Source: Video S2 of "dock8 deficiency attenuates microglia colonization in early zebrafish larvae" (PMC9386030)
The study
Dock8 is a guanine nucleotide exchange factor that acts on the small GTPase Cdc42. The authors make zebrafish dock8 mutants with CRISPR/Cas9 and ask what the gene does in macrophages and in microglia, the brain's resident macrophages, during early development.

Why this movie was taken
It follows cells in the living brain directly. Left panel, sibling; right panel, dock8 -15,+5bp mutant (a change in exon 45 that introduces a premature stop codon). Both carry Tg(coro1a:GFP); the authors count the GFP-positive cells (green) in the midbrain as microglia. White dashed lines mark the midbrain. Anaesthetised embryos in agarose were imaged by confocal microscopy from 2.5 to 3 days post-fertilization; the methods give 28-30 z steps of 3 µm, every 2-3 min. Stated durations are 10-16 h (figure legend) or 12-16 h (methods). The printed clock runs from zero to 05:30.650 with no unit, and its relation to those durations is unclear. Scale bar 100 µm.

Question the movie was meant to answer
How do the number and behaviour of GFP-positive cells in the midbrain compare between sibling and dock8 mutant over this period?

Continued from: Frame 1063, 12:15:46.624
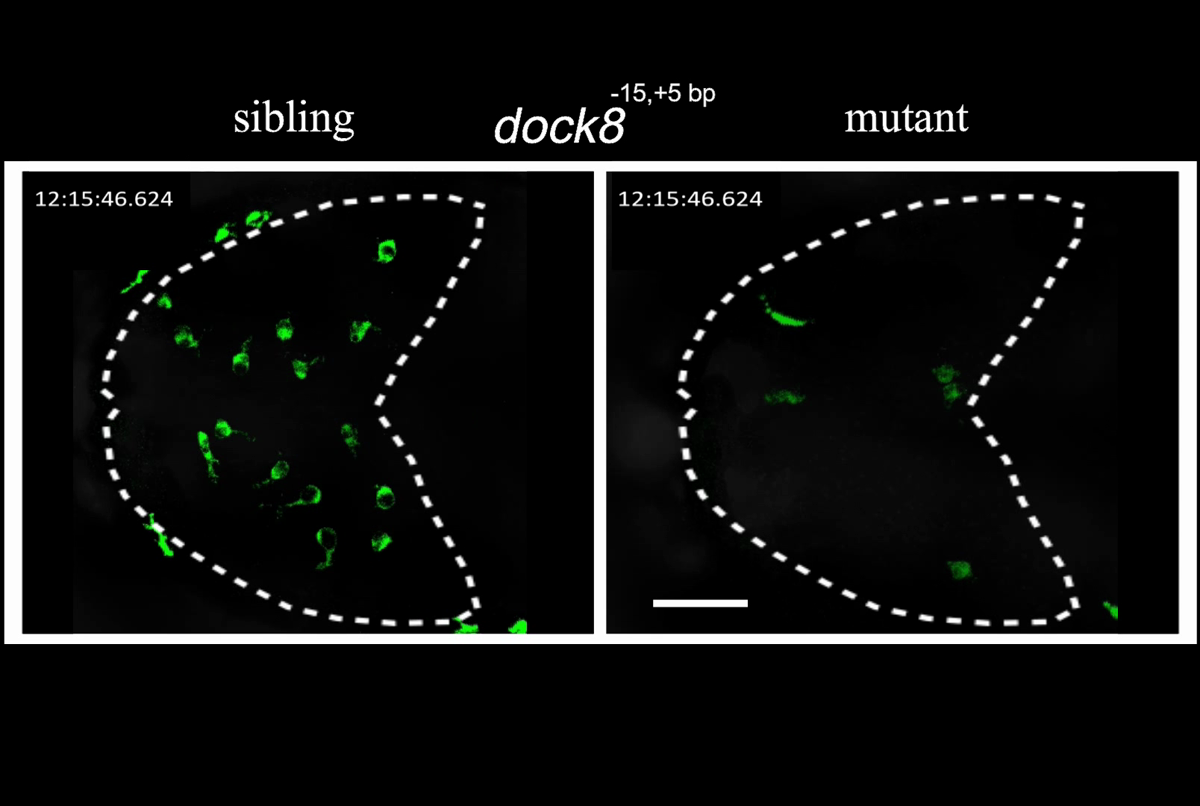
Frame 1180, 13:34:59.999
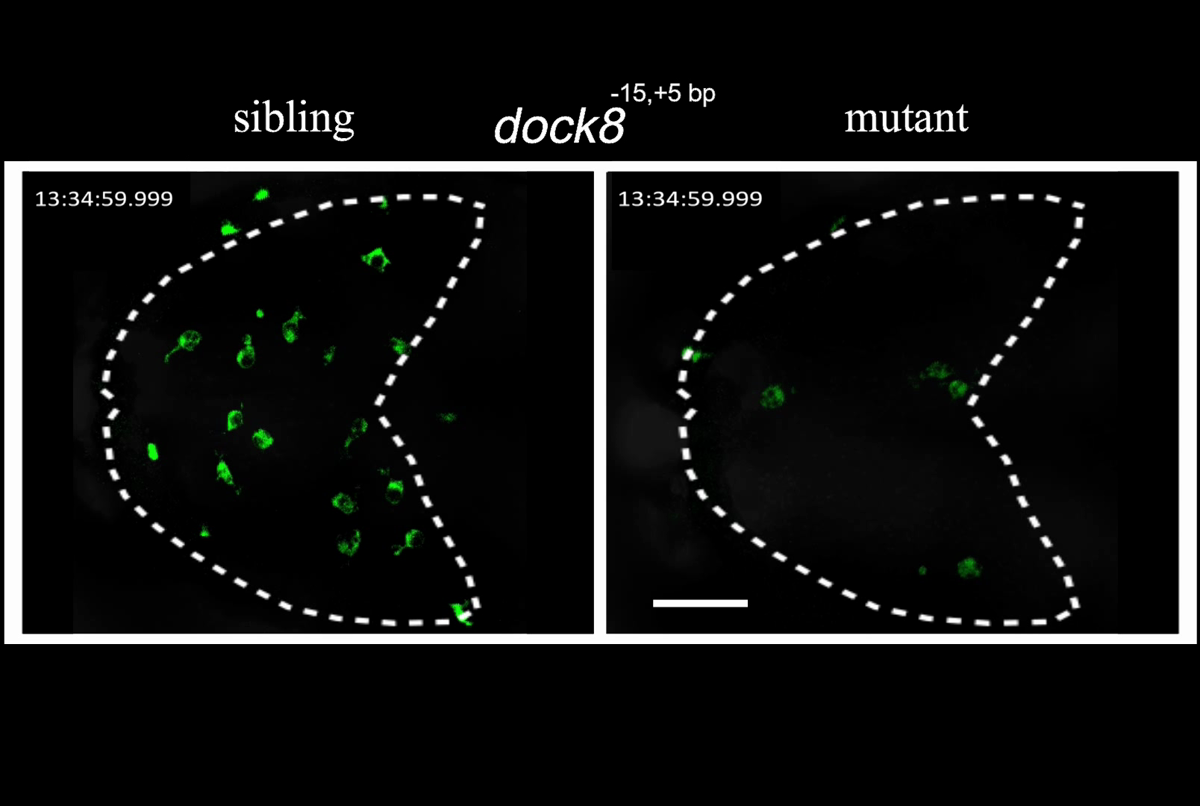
Sibling macrophages now form a settled but still mobile population: about fourteen residents can be matched throughout. Three shift some 40 µm, one to the posterior border after extending a long process and another to join the anterior pair. A bright, hole-free visitor appears and vanishes anterolaterally. Beside it, a tiny GFP-positive body stays put for about an hour, although neighbouring residents' processes reach close to it; it may be a leukocyte fragment being sampled, but no uptake is visible. The branched edge cell leaves the lateral margin late, and a compact cell appears just inside farther anteriorly, so it may have entered.

In the mutant, the elongated newcomer disappears early, another failed establishment. The two-lobed deep resident partly fades, then opens into two separate bodies. Two touching cells therefore fit better than one lobed cell, and an unseen division remains possible, giving perhaps four residents. They travel little and look mostly compact, though their dimness could hide fine processes. Cells again reach the border late.

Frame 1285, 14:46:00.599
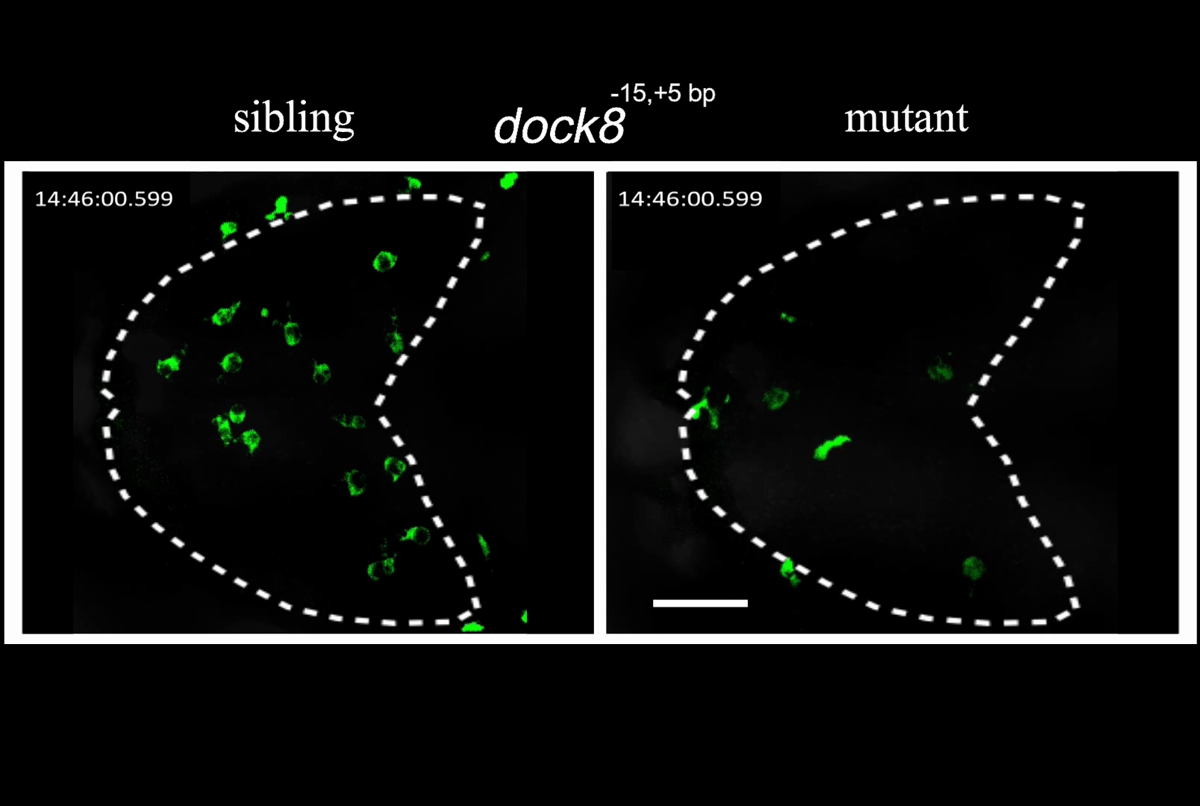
Sibling macrophages still gain the occasional resident while regrouping, so about fifteen now lie inside. A faint streak at the anterolateral margin becomes an elongated cell just inside it, crawls some 30 µm inward, rounds around GFP-free spaces and stays beside two neighbours, extending a process; this is a visible entry, not a division. One resident crawls nearly 50 µm to a touching pair behind a thin leading process, as if sharing their cue. The tiny body nearby persists unengulfed. The compact anterior cell, probably the one I suggested had entered, leaves its place; bright, hole-free shapes then appear against a resident, at the anterolateral border and farther posteriorly before vanishing. If these are one cell, it is another rover, not a colonist.

The mutant falls to three clear residents as one of the deep pair fades, perhaps by depth change. A bright cell slides to the anterior midline and lingers just inside, branching, while another waits at the lateral margin. At the end, a hole-free, elongated cell crosses the posterior midline border and runs some 250 µm through the midbrain in about ten minutes, so speed and access are intact without functional Dock8. Supply again exceeds establishment.

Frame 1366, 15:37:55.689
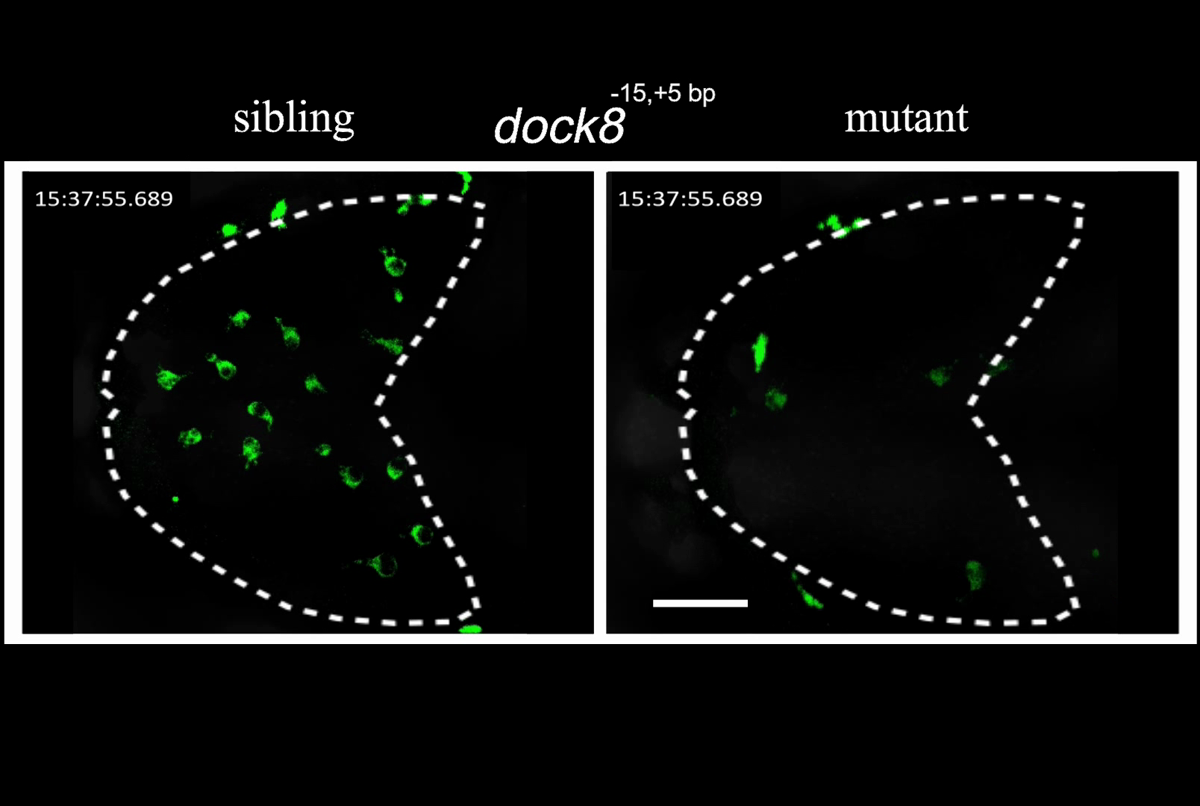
Sibling macrophages keep their colony near fifteen while dispersing and sampling. The anterior cluster opens late: one member moves some 35 µm anterolaterally and another medially, so their clustering was temporary, perhaps ending as a shared target was cleared. The tiny anterolateral body disappears between two successive views while processes from two neighbours point toward it; only later does one of their bodies shift that way. Engulfment by a process is plausible, though no uptake is seen. Another small, bright body stays between two posterolateral residents. A bright, hole-free cell appears to travel about 180 µm from the central residents to the lateral margin, then vanishes, as a neutrophil or overlying macrophage might.

The mutant keeps three nearly stationary residents. The branched cell inside the anterior midline dwindles to dim pieces, another failed establishment; an elongated, bright cell then appears beside the anterior resident about 60 µm away, perhaps the same cell moving off or a new visitor. The rover turns back through the midbrain to the posterior border, sweeps laterally along it, overlaps the lateral resident for several views and leaves at the posterolateral corner. Other cells slide along both lateral margins, so fast movement and access persist without functional Dock8, but lasting residence remains rare.

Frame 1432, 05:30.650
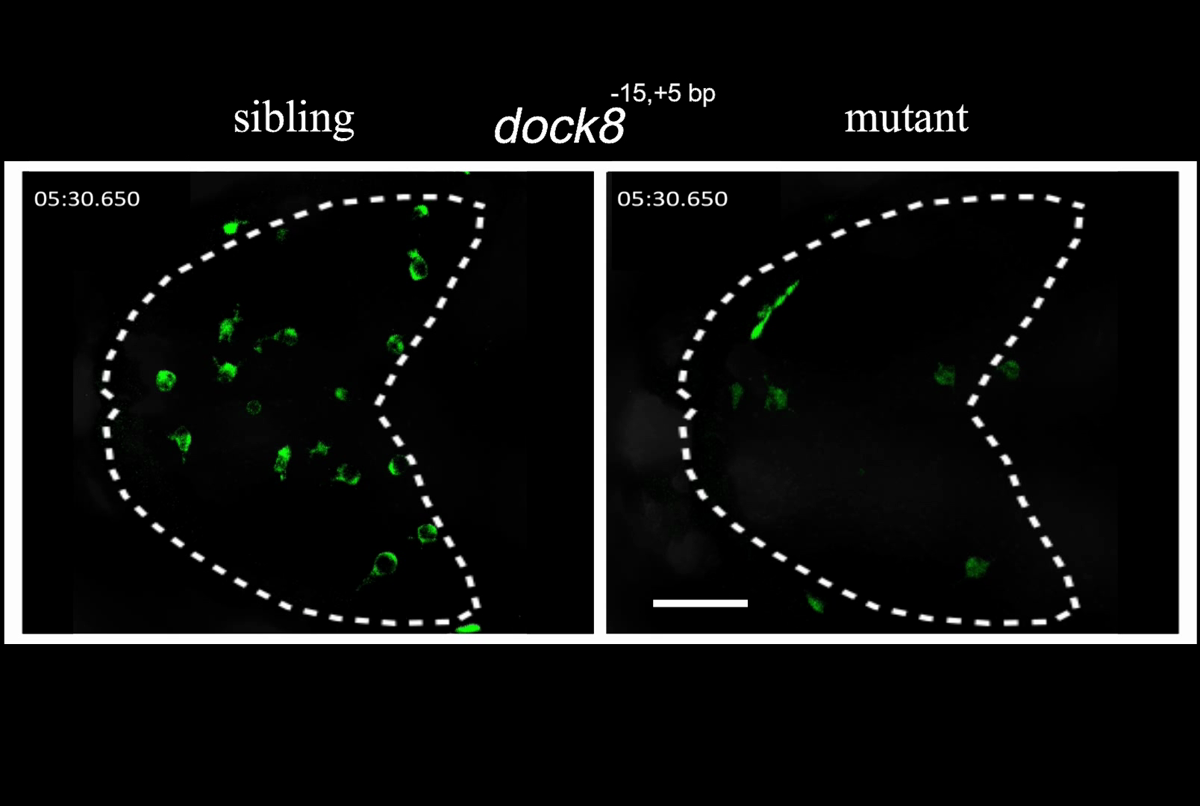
Sibling macrophages end as an established colony: about fifteen matched residents, plus a compact cell just inside the posterolateral margin. Two residents crawl some 30 µm posteriorly, while a central one shrinks to a dim ring, by depth change or rounding around a vacuole. A small body draws close to a posterolateral resident and vanishes, plausibly engulfed. A bright, hole-free rover skirts the opposite margin and leaves.

The mutant keeps three clear residents, barely moving, plus a dim anterior neighbour. The second deep cell probably returns, now just beyond the posterior border. The bright anterolateral visitor moves off and vanishes. Where it passed, a thinner signal appears, shows as two or three separate pieces, then lines up into a beaded thread about 100 µm long, and ends as one piece about 80 µm long. Because the pieces rejoin, this is not lasting shattering; it could be an overstretched cell, a thin cell partly outside the imaged depth, or cells end to end.

Overall, the mutant accumulates far fewer lasting residents although motile cells reach its midbrain, favouring poor establishment; one fish per genotype cannot exclude fewer precursors or poor survival. The last clock stamps restart from zero over a repeated image, so the movement shown ends at about 16:16.

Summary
Young macrophages colonise the midbrain and become its first microglia. They crawl by actin protrusion, probably toward dying neurons. The sibling rises from about six cells (00:00) to eleven (04:55) and thirteen to fourteen (06:49 to 08:44), dips to about twelve visible (11:44), and ends near fifteen. Growth comes from cells crossing the margin, two of them clearly (by 04:55 and 14:46), from cells emerging from another depth, and from overlapping cells separating; I saw no definite division. After the first four hours residents travel less: the median net shift in half an hour falls from about 24 µm to 11 µm and then 8 µm. They repeatedly extend and withdraw processes and increasingly form thin rims around GFP-free spaces, probably phagosomes. The mutant starts with two cells, holds three at 04:55, briefly four at 08:30, shows two clearly at 11:44, and ends with three clear residents, a dim neighbour and a thin, elongated cell. Mutant cells often reach or cross the border, but most leave or fade, and some faded residents return in place, so depth changes hide cells. The clock reads in hours to 16:16, matching the stated durations; the last stamps, ending at 05:30.650, sit on a repeated image.

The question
The movie answers partly. For number, the contrast is clear in these two fish: the sibling holds more cells throughout, from six versus two at 00:00 to about fifteen versus three to five at the end. The deficit therefore predates the movie and widens. The sibling's rise fits other work, where control tectum gains microglial precursors steeply between 48 and 72 hours (PMC8651297). For behaviour, the answer is weaker. Mutant residents slow down as sibling ones do and shift even less (about 15 µm per half hour at first, then 4 to 6 µm), but only two to four could be followed. Other mutant cells cross the midbrain at 10 to 25 µm per minute, so Dock8 is not essential for leukocyte movement, though these may not be microglial precursors. Newcomers rarely stay (08:30, then 11:44). In the study's companion movie of macrophages over the yolk, tracked mutant cells make shorter paths, so slower precursors remain possible. One fish per genotype cannot separate poor establishment from fewer precursors, delay or poor survival.

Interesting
First, sibling residents become ring-like around large GFP-free spaces (11:44, end), while most mutant residents look dimmer and more uniform, although one shows a small hole early (03:25). This could mean less engulfment or digestion without Dock8. Confidence is low, because dimness hides holes and nuclei exclude some GFP. Test with apoptotic-neuron and lysosome reporters plus a nuclear marker, at matched depth.

Second, bright, hole-free cells run through both midbrains and leave: one sibling cell covers about 300 µm in under half an hour (before 11:03), and one mutant cell about 250 µm in ten minutes (14:46). They may be neutrophils or macrophages in overlying tissue, which would inflate midbrain counts. Confidence that they differ from residents is moderate to high. Test with mpx and mpeg1 reporters, and locate them in the z stacks.

Third, near the end a thin mutant signal appears in separate pieces, lines up into a thread about 100 µm long, and shortens to about 80 µm. It could reflect poor shape control in tight tissue, as in DOCK8-deficient T cells, a thin cell partly outside the imaged depth, or cells end to end; the pieces rejoin, which argues against lasting shattering. Confidence is low. Test with membrane and nuclear labels, a Cdc42 activity sensor, and macrophage-specific dock8 rescue across many larvae.

